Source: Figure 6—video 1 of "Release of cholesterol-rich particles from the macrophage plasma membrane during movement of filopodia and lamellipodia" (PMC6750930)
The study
Earlier work showed that cultured macrophages release cholesterol-rich particles about 30 nm across onto the surface around them. The authors combine live-cell imaging, electron microscopy and drug treatments to ask how this release comes about and what the particles contain.

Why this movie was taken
It is the vehicle control (label "DMSO" in the frame) of a set of four; the others show cells given a focal adhesion kinase (FAK) inhibitor, acetylated LDL to load them with cholesterol, or both. The cells are thioglycollate-elicited peritoneal macrophages from wild-type C57BL/6 mice, plated on glass-bottom dishes. One grey-scale panel, with no fluorescent marker mentioned for this movie; the live-cell methods describe a Zeiss LSM800 with a 20× objective at 37 °C and 5% CO2. One image every 5 min for 30 h; the file repeats frames (1103 frames). No clock or scale bar is visible in the frames supplied. The particles are far too small to be seen here.

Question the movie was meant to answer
What do macrophages given vehicle alone do over 30 h, in position, shape and any protrusions, as a baseline for the treated cells?

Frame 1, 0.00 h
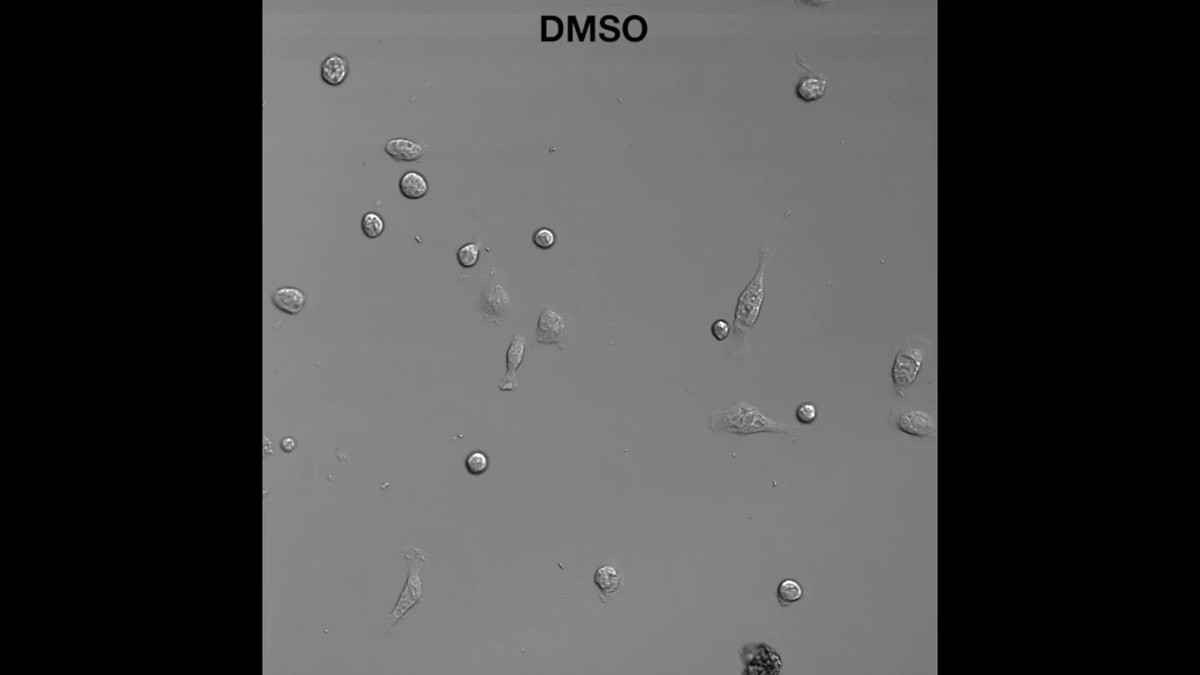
These are macrophages recruited into the mouse peritoneum by thioglycollate, now sitting sparsely on a glass-bottom dish, where each can crawl with few neighbours in its way. In macrophages generally, actin polymerisation pushes out thin lamellipodia, integrins grip the surface, and actomyosin contraction pulls the rear in. FAK helps adhesions signal and turn over (fibroblasts without FAK turn adhesions over poorly and move less, PMC3430618), so it probably affects how easily a cell lets go of places it has held. If membrane or cholesterol-rich particles are left behind as cells move or retract, that cycle matters. This vehicle control will show how much the cells do it without FAK inhibition or added cholesterol.

At the start, the population is mixed in its attachment. Several cells are elongated and well spread, with a thick, granular body drawn into tapering processes; one has a narrow waist leading to a flared foot, which suggests polarity, though a still frame cannot show which end leads. Others are very flat with ragged, thin margins, so they probably adhere broadly. Many remain round and bright-edged, thus taller and little spread; these may be macrophages still settling, weakly attached cells, or, for the smallest, other leukocytes from the lavage. Vacuole-like structures inside several cells fit an active endocytic system. Movement cannot be judged yet.

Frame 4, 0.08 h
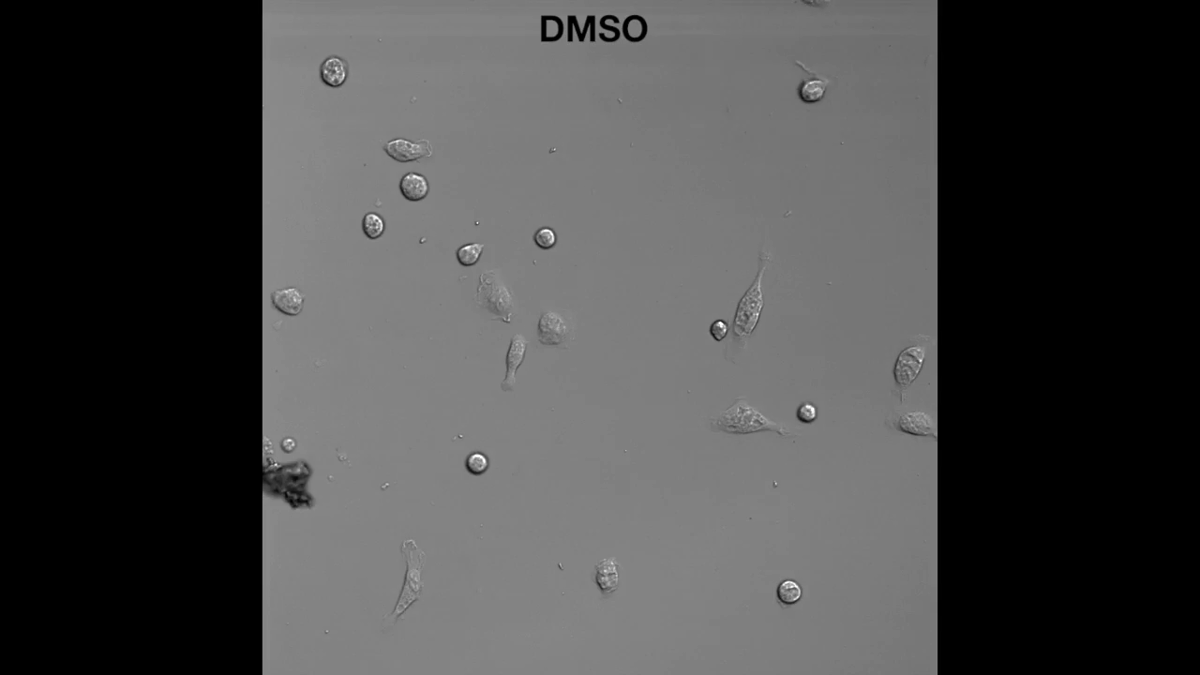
The spread macrophages are remodelling their edges within a single 5-minute interval, while their bodies stay almost in place. One oval cell near the round cells has pushed out a clear, blunt lobe at one end, probably a lamellipodium driven by actin polymerisation. The very flat cell now has folded ridges at one end and a small compact tip at the other. That fits membrane ruffling with local retraction, though it isn't yet net travel.

The waisted cell's ruffled foot has become smaller and smoother, so that foot was a changeable edge rather than a fixed anchor, and its role as front or rear is still open. A small, rounded cell above the flat one, already slightly pointed at the start, has lengthened its point into a teardrop, suggesting a point of attachment under tension or a growing protrusion.

Most of the round cells barely change, consistent with weak spreading or low protrusive activity. With vehicle alone, protrusion and retraction are thus already quick in the spread cells, but one interval cannot show persistent migration.

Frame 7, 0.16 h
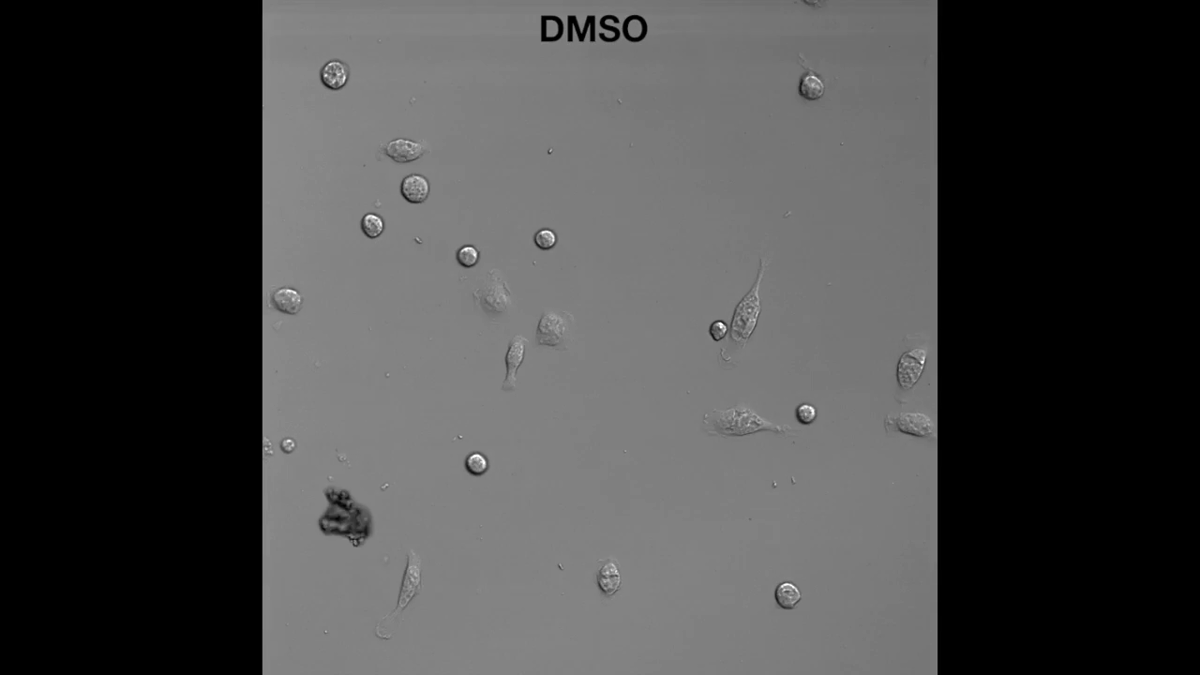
The spread macrophages are redistributing protrusion between their ends, and a few now hint at directed movement. The long cell beside a small round neighbour has put out a curled, ruffled edge at its broad end, while its body has shifted slightly that way and its tapered end has drawn in a little. That fits a lamellipodium leading and a tail under contraction. The elongated cell near the bottom has narrowed its formerly ruffled upper end and extended a thin process with a flared tip from the other, so its dominant protrusion has probably switched ends.

Other extensions were short-lived. The oval cell has lost its blunt lobe and now bears thin veils at both ends, the flat cell has withdrawn its compact tip, and the teardrop cell is round again, so its point was not a lasting attachment. Actin-driven probing, with many contacts lost within minutes, is probably the baseline here. Whether retraction leaves material behind cannot be resolved.

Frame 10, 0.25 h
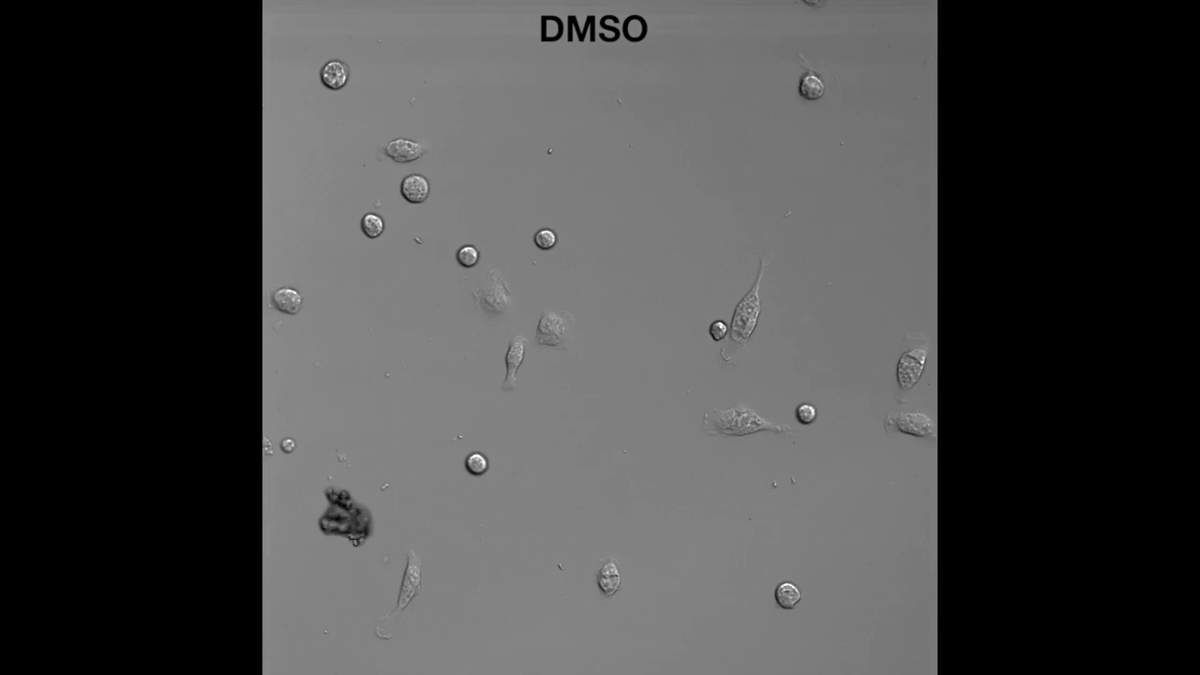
The macrophages show no resolvable change over this interval. The long cell beside its small round neighbour keeps the same curled leading ruffle and drawn-out tail, the lower elongated cell keeps its flared tip, and the flat cells keep the same folds and thin margins. Because these edges were remade in each earlier interval, a simultaneous halt in every cell is unlikely to be biological. This is most likely the same exposure shown again, since the file repeats frames, so it should not be read as a pause in actin-driven protrusion or as stabilised adhesions.

The possible directed movement of the long cell and the probable switch of dominant end in the lower cell therefore remain untested, and the round cells give no new evidence about whether they will spread.

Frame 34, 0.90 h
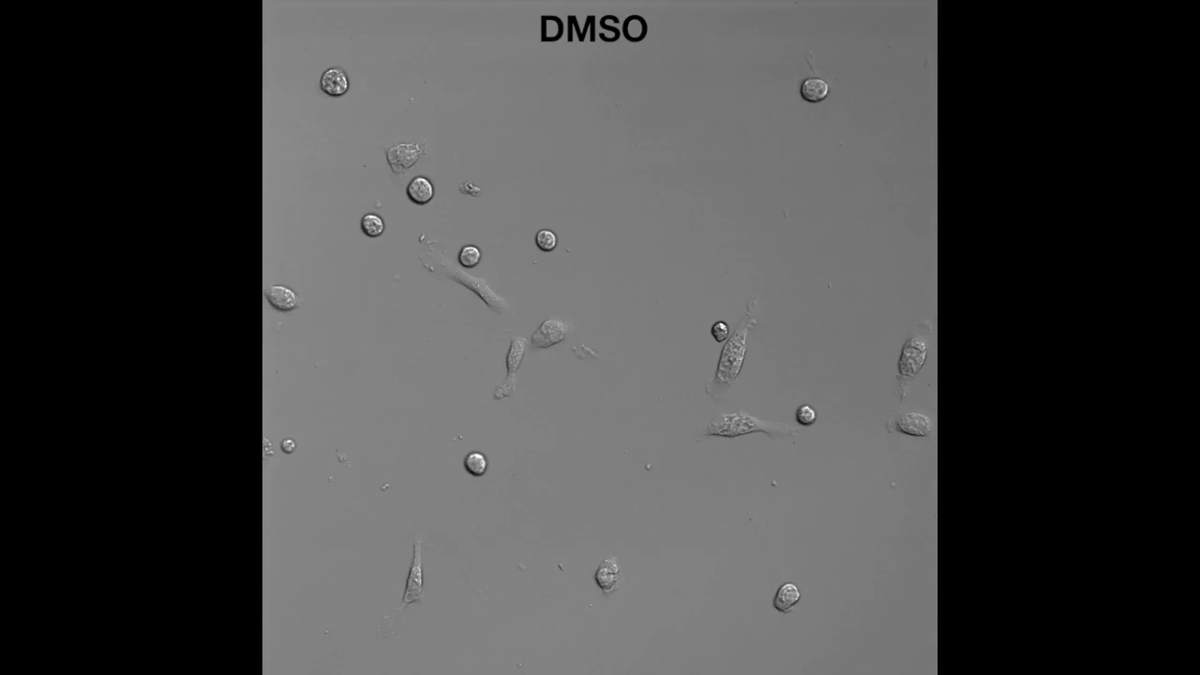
The macrophages now separate into cells that truly travel and cells that only probe. The long cell has moved about half its length toward its ruffled end, passing its small round neighbour, which stayed put. Its tapered rear has followed, so this is net migration, probably with front adhesion matched by contraction and release behind.

The flat cell first withdrew its edge, then sent a broad sheet outward and stretched into a narrow band with a ruffled tip, while its opposite end hardly moved. It has polarised, but rear release still lags behind protrusion. A small particle lies near its tip; whether the cell is sensing it is a guess.

The lower elongated cell grew a large flare at its upper end, then lost it, with little net displacement, so its earlier switch was not a lasting choice of front. The waisted cell likewise reworks its foot without travelling. Most round cells remain unspread.

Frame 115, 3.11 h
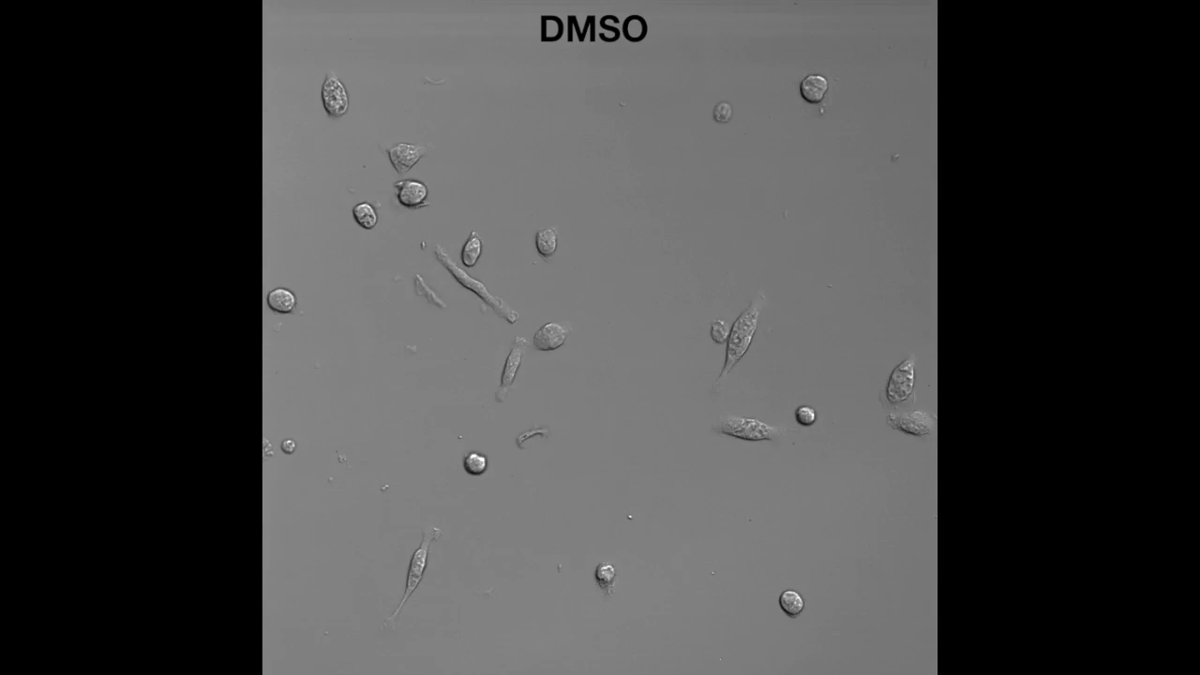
One small cell probably dies, while several quieter macrophages begin to spread or slide. The small round neighbour of the long cell stays compact and strongly refractile until about 1.36 h, then loses that tall outline within a single 5-minute step. It becomes a pale, granular body holding one bright lump that fades by about 2.3 h. So abrupt a collapse, with no spreading margin afterward, fits rupture of an already failing cell better than attachment.

Other round cells are coming alive. Two become ragged or spindle-shaped after 2.3 h and another raises small folds around its rim, probably as integrin contacts grow strong enough to support actin-driven spreading. The round granular cell above the upper cluster becomes oval and slides about a third of its diameter toward the others, trailing a thin process. Spreading is also reversible: the small cell low in the field rounds up, leaving fine strands on one side that are probably retraction fibres.

Travel remains uneven. The long cell stops advancing by about 1.2 h, swings back and forth, and ends roughly a fifth of a body length back toward its former tail. A cell at the edge of the field moves toward its neighbour, trailing a tapered end, and the narrow band cell reworks both tips without escaping. Slender fragments that come and go are probably drifting debris. A small strand first clear beside the isolated round cell at about 3.0 h, just after that cell ruffled, could instead have been left by it.

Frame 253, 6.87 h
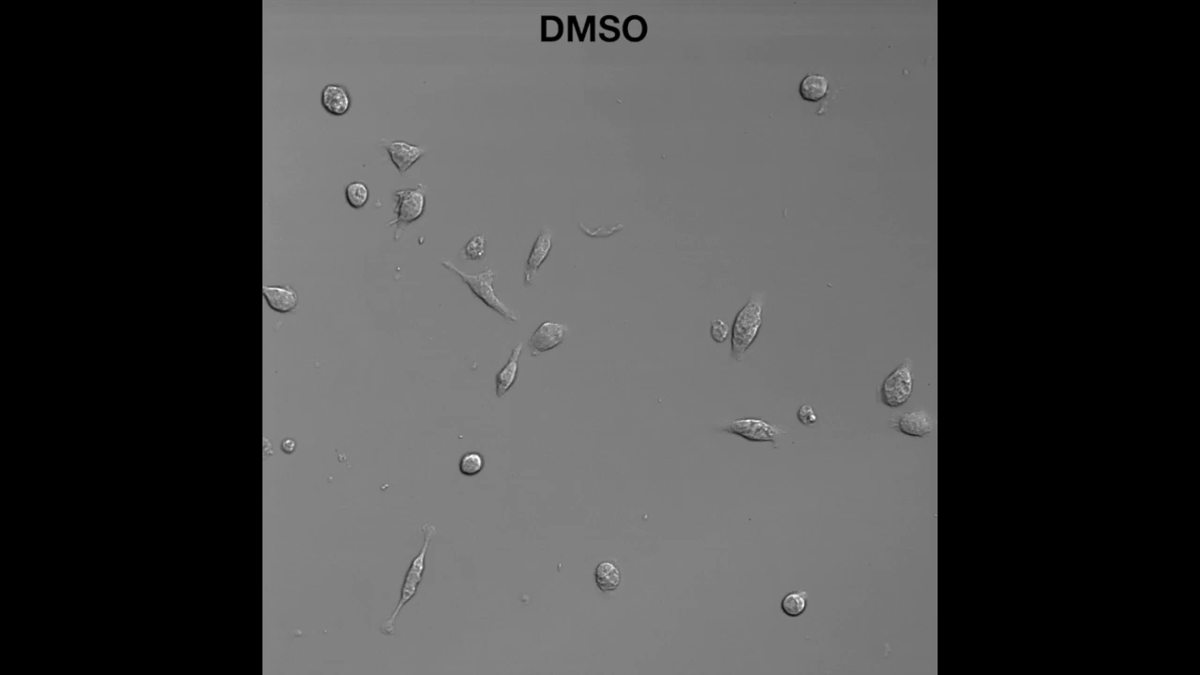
Two small cells die during this interval, with shapes that fit apoptosis. The round cell near the horizontal spindle cell is intact at 4.03 h, breaks into large blebs by 4.14 h, rounds again, then fades to a granular remnant by about 5.2 h. The spindle-shaped cell beside the band cell changes shape freely, becomes a smooth oval by 5.34 h, fragments by 5.5 h and ends the same way. In apoptosis elsewhere, caspase cleavage of ROCK1 drives such forceful contraction and blebbing (PMC8087448). They may be short-lived leukocytes from the lavage or failing macrophages; no neighbour visibly engulfs them.

The survivors keep remodelling without much travel. The long cell draws its body a further fifth of its length back toward its original position by about 4.2 h, withdraws the process it had led with, and then stays put. Its early advance has thus been largely undone, and it is shorter at both ends. The waisted cell now throws its bulk repeatedly from one end to the other, with swings from about 4.2 h that can take only 5 to 20 minutes; cortical contraction between two held ends is a likely cause. The band cell broadens mid-body, consistent with competing protrusions. The small lower cell has respread after rounding, so its rounding was a reversible loss of adhesion, not death.

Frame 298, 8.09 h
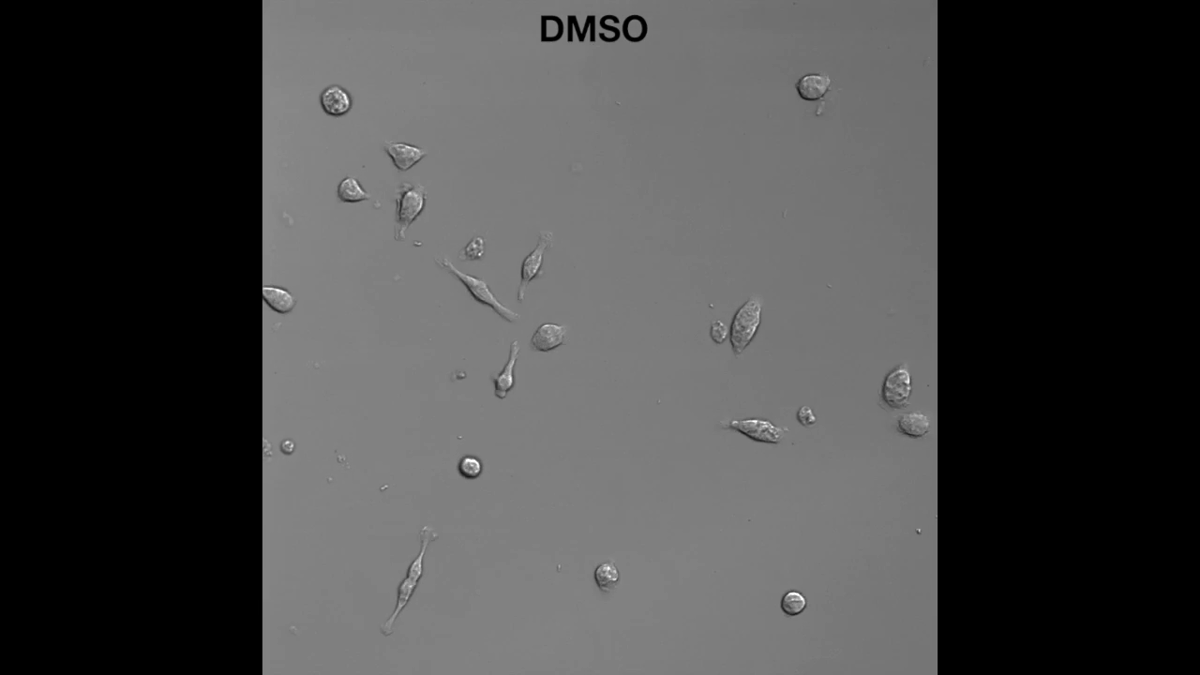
The most active macrophage, the short elongated cell below the band cell, shuttles its body between two ends that stay attached. Its bulk swells and moves to the upper end by 7.28 h, leaving a thin process behind, then is back at the lower end by 7.47 h. It swings up again as a smooth ball by 7.79 h, elongates at about 7.90 h and is once more bulged low by 8.09 h, so one round trip takes only about half an hour. Cortical actomyosin contraction probably drives the cell body along while adhesions hold both tips, so rapid internal movement yields almost no travel.

One round cell polarises more steadily: it becomes oval, then a teardrop from about 7.5 h, and its body shifts slightly away from the point. This could be a tethered rear or a new protrusion. The small spindle cell above the band cell draws its body back from a lengthening, flared process and still has a second tail, so its front is unresolved.

The band cell's mid-body sheet comes and goes. The death remnants persist without visible engulfment.

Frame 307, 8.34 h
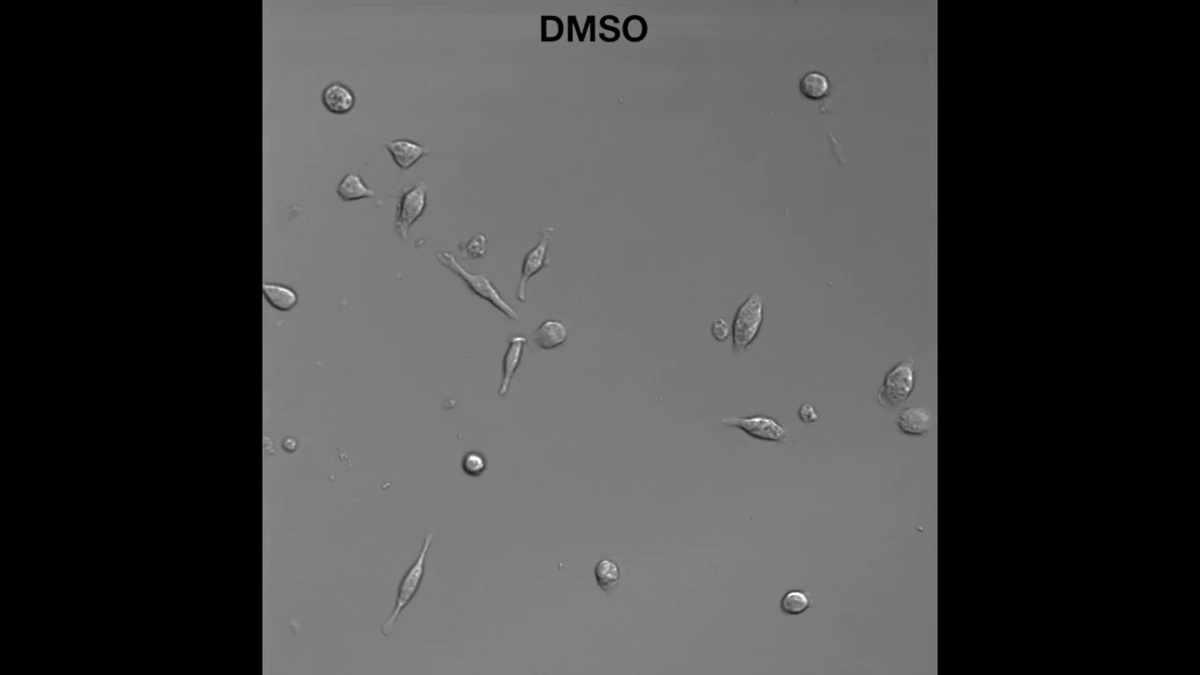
The shuttling macrophage below the band cell repeats its cycle: its bulk jumps from the lower to the upper end within one 5-minute step, returns low by 8.26 h, then spreads along the cell by 8.34 h. Both ends still hold, so cortical contraction probably keeps redistributing cytoplasm between adhesions, possibly faster than this sampling can follow. Its upper end now carries a broad, blunt ruffle facing the rounded neighbour, without clear contact.

The lower elongated cell loses its central waist and gathers into one spindle-shaped body. Its upper process reaches farther at 8.26 h, then loses its flared tip by 8.34 h, another failed extension rather than travel. The band cell's mid-body sheet widens and narrows again between persistent tips.

By contrast, the ragged oval cell far from this cluster becomes smooth and round, probably losing spread adhesions; it does not bleb, so death isn't indicated. Slender material nearby cannot be identified as cell-derived. The teardrop cell keeps its point but does not advance.

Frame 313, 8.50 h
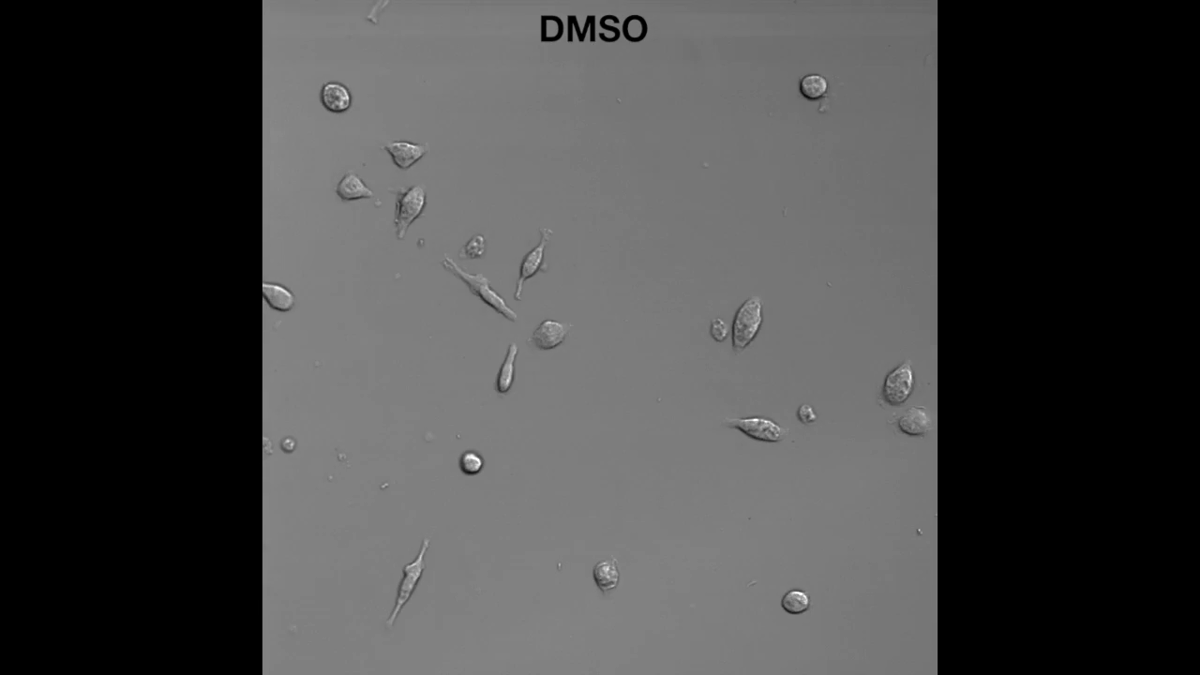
The shuttling macrophage below the band cell goes through another cycle, and this time its upper front collapses. By 8.45 h its bulk is folded into the upper end above a thin, footed process; by 8.47 h the bulk fills a smooth lower end, and the broad ruffle has become a narrow, slightly withdrawn stalk. Cortical contraction has probably outpaced actin assembly there, so the ruffle facing the neighbour was another short-lived probe. That neighbour loses its veil on the facing side and extends a fine point on the opposite side; whether either cell sensed the other is a guess.

The lower elongated cell draws in both tips and raises a side lobe near its upper process, which fits contraction with a new lateral protrusion. The band cell's bulk shifts toward its lower half, and its upper tip becomes ragged and retracts a little.

The ragged oval cell stays round without blebbing. The slender fragment near it has gone, which favours drifting debris over a cell deposit. None of these cells has clearly migrated.

